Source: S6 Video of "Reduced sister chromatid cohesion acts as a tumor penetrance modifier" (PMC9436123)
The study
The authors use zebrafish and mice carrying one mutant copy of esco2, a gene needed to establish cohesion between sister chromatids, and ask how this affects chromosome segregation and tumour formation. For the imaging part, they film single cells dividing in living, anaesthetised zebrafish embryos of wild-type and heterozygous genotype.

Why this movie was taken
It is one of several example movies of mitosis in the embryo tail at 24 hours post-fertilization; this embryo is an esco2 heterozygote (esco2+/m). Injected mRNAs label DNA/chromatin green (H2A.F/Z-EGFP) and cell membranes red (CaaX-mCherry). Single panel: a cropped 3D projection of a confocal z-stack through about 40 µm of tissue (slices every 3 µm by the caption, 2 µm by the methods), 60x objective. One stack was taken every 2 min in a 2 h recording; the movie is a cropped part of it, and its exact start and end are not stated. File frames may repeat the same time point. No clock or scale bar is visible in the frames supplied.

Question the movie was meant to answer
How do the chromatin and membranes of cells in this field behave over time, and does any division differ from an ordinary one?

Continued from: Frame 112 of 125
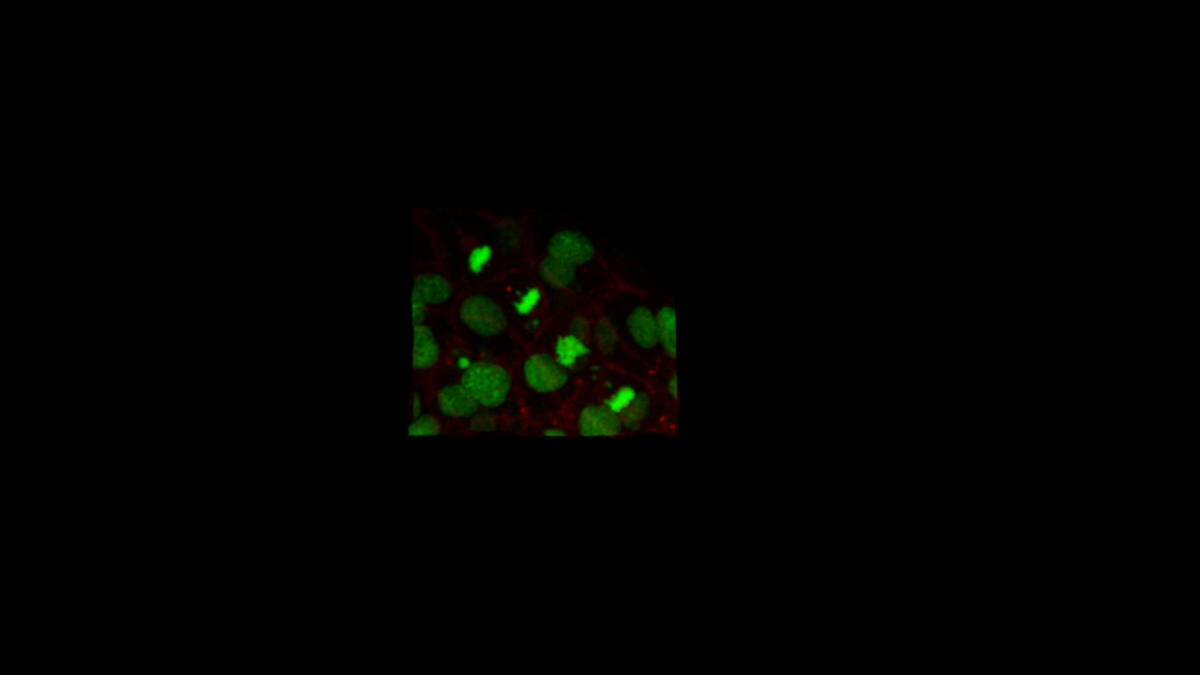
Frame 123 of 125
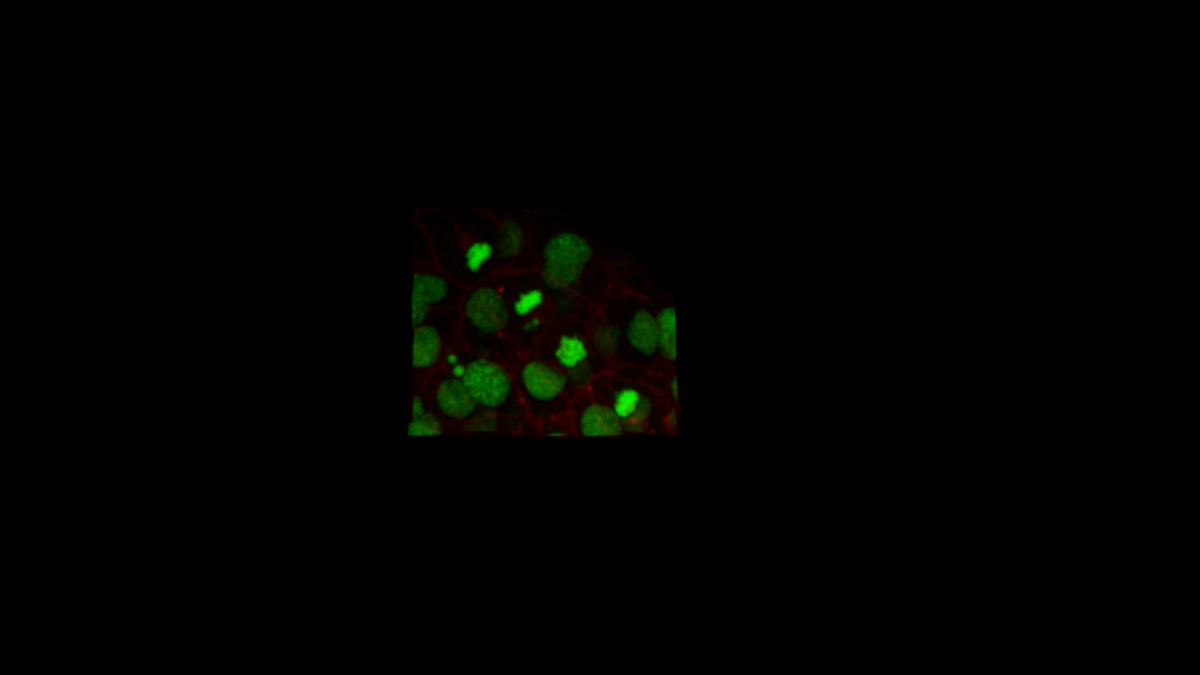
Both cells are passing from late anaphase toward telophase and are dividing in two. Over about 4 minutes their sister sets move only about 5% farther apart and become thicker, smoother masses. This probably reflects slowing spindle elongation and chromosome clustering, perhaps with nuclear envelopes starting to re-form, although no envelope marker is present. Cleavage advances meanwhile: in the lower cell the two inward membrane folds have met, and in each cell a continuous CaaX-mCherry line now crosses between the sister sets and joins the borders on both sides. The projection cannot show that the daughters are sealed through their full depth, and abscission normally follows later.

The lagging chromatin is mostly resolved. In the lower cell, the three pieces drop to what remains close beside the ragged set, and then none is distinct, leaving only a faint nub on the other set. The upper cell's last small piece also disappears, and no chromatin is seen under either cleavage line. The pieces were probably delayed chromatids pulled in late, as merotelic attachments often allow, so the lower cell's error may have been only transient lagging. Rejoining does not prove each reached the correct daughter.

The older spots persist, one pair now brighter and rounder. The other pair lies beside the upper cell's nearer daughter set; because it was there before anaphase, it is not the chromatin that lagged, but whether it sits inside that daughter is unclear.

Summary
In a dividing cell, Esco2-dependent cohesion should hold sister chromatids together until all are attached to the spindle and separase releases them. Counting the distinct stacks at 2 min each, two neighbouring tail cells condensed their chromatin by about 14 min and probably lost their nuclear envelopes near 20 min. Both formed plates, but each had stray chromatin before anaphase. A rod lay off the plates at about 24–30 min, mostly on the lower cell's side of the border, and probably joined the lower plate by 34 min. The upper plate kept a small piece beside it. Both cells entered anaphase near 38 min, roughly 18 min after envelope breakdown, leaving small pieces between the sister sets. Spindle forces then moved the sets well apart, and CaaX-mCherry furrows closed in from about 40 min. By about 44 min the sets were compact, no lagging piece was distinct, and a continuous membrane line crossed each midzone. The neighbours stayed in interphase.

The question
The movie answers this largely. It shows chromatin passing from interphase (frame 1) through prometaphase (56), metaphase (101) and anaphase (107) to near telophase (123), with membrane dividing both cells (112–123). Neither division looks entirely ordinary: a rod lies off the plates (72–83), two pieces lag in the upper cell (107), and three small pieces lie between the lower sets (112). By 123 these are no longer distinct, which fits transient lagging, but chromatin could be hidden or missegregated. Timing gives no sign of delay: wild-type tail cells average 21 to 25 min from envelope breakdown to re-formation, while those lacking Esco2 whose chromosomes scatter take about 80 min [PMC4527282]. A stray piece off the plate is not specific either, since the wild-type companion movie shows a brief one, but that study saw no erroneous division in 11 wild-type cells and lagging chromosomes in 37% of esco2-null divisions. Without cohesin and kinetochore markers, and with two cells, reduced Esco2 cannot be shown to be the cause.

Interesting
1. The two cells enter mitosis and anaphase nearly together, with almost parallel division axes (107, 123). They may be recent sisters, or a tissue-wide polarity or tension cue may align their spindles. The match is clear, but two cells could coincide by chance. Lineage tracing and axis measurements across many tails, with planar polarity disrupted, would test this.

2. Two pairs of round chromatin spots lie beside other nuclei. One site is already very faint at 56 and brightens strongly from about 90; the other appears at 95. Both predate anaphase and persist (107, 123). They could be apoptotic bodies or micronuclei from earlier divisions, or could have drifted into view. Their origin is uncertain; annexin V, caspase and lamin reporters with longer tracking would help.

3. The rod's fate is ambiguous: a similar rod reached the lower plate, yet spots appeared near its first site one time point after that site looked empty (83, 95, 123). It could be a late-congressing chromosome or a fragment left behind. My confidence in rejoining is moderate. Faster imaging with a centromere marker and a DNA-damage marker would distinguish these.

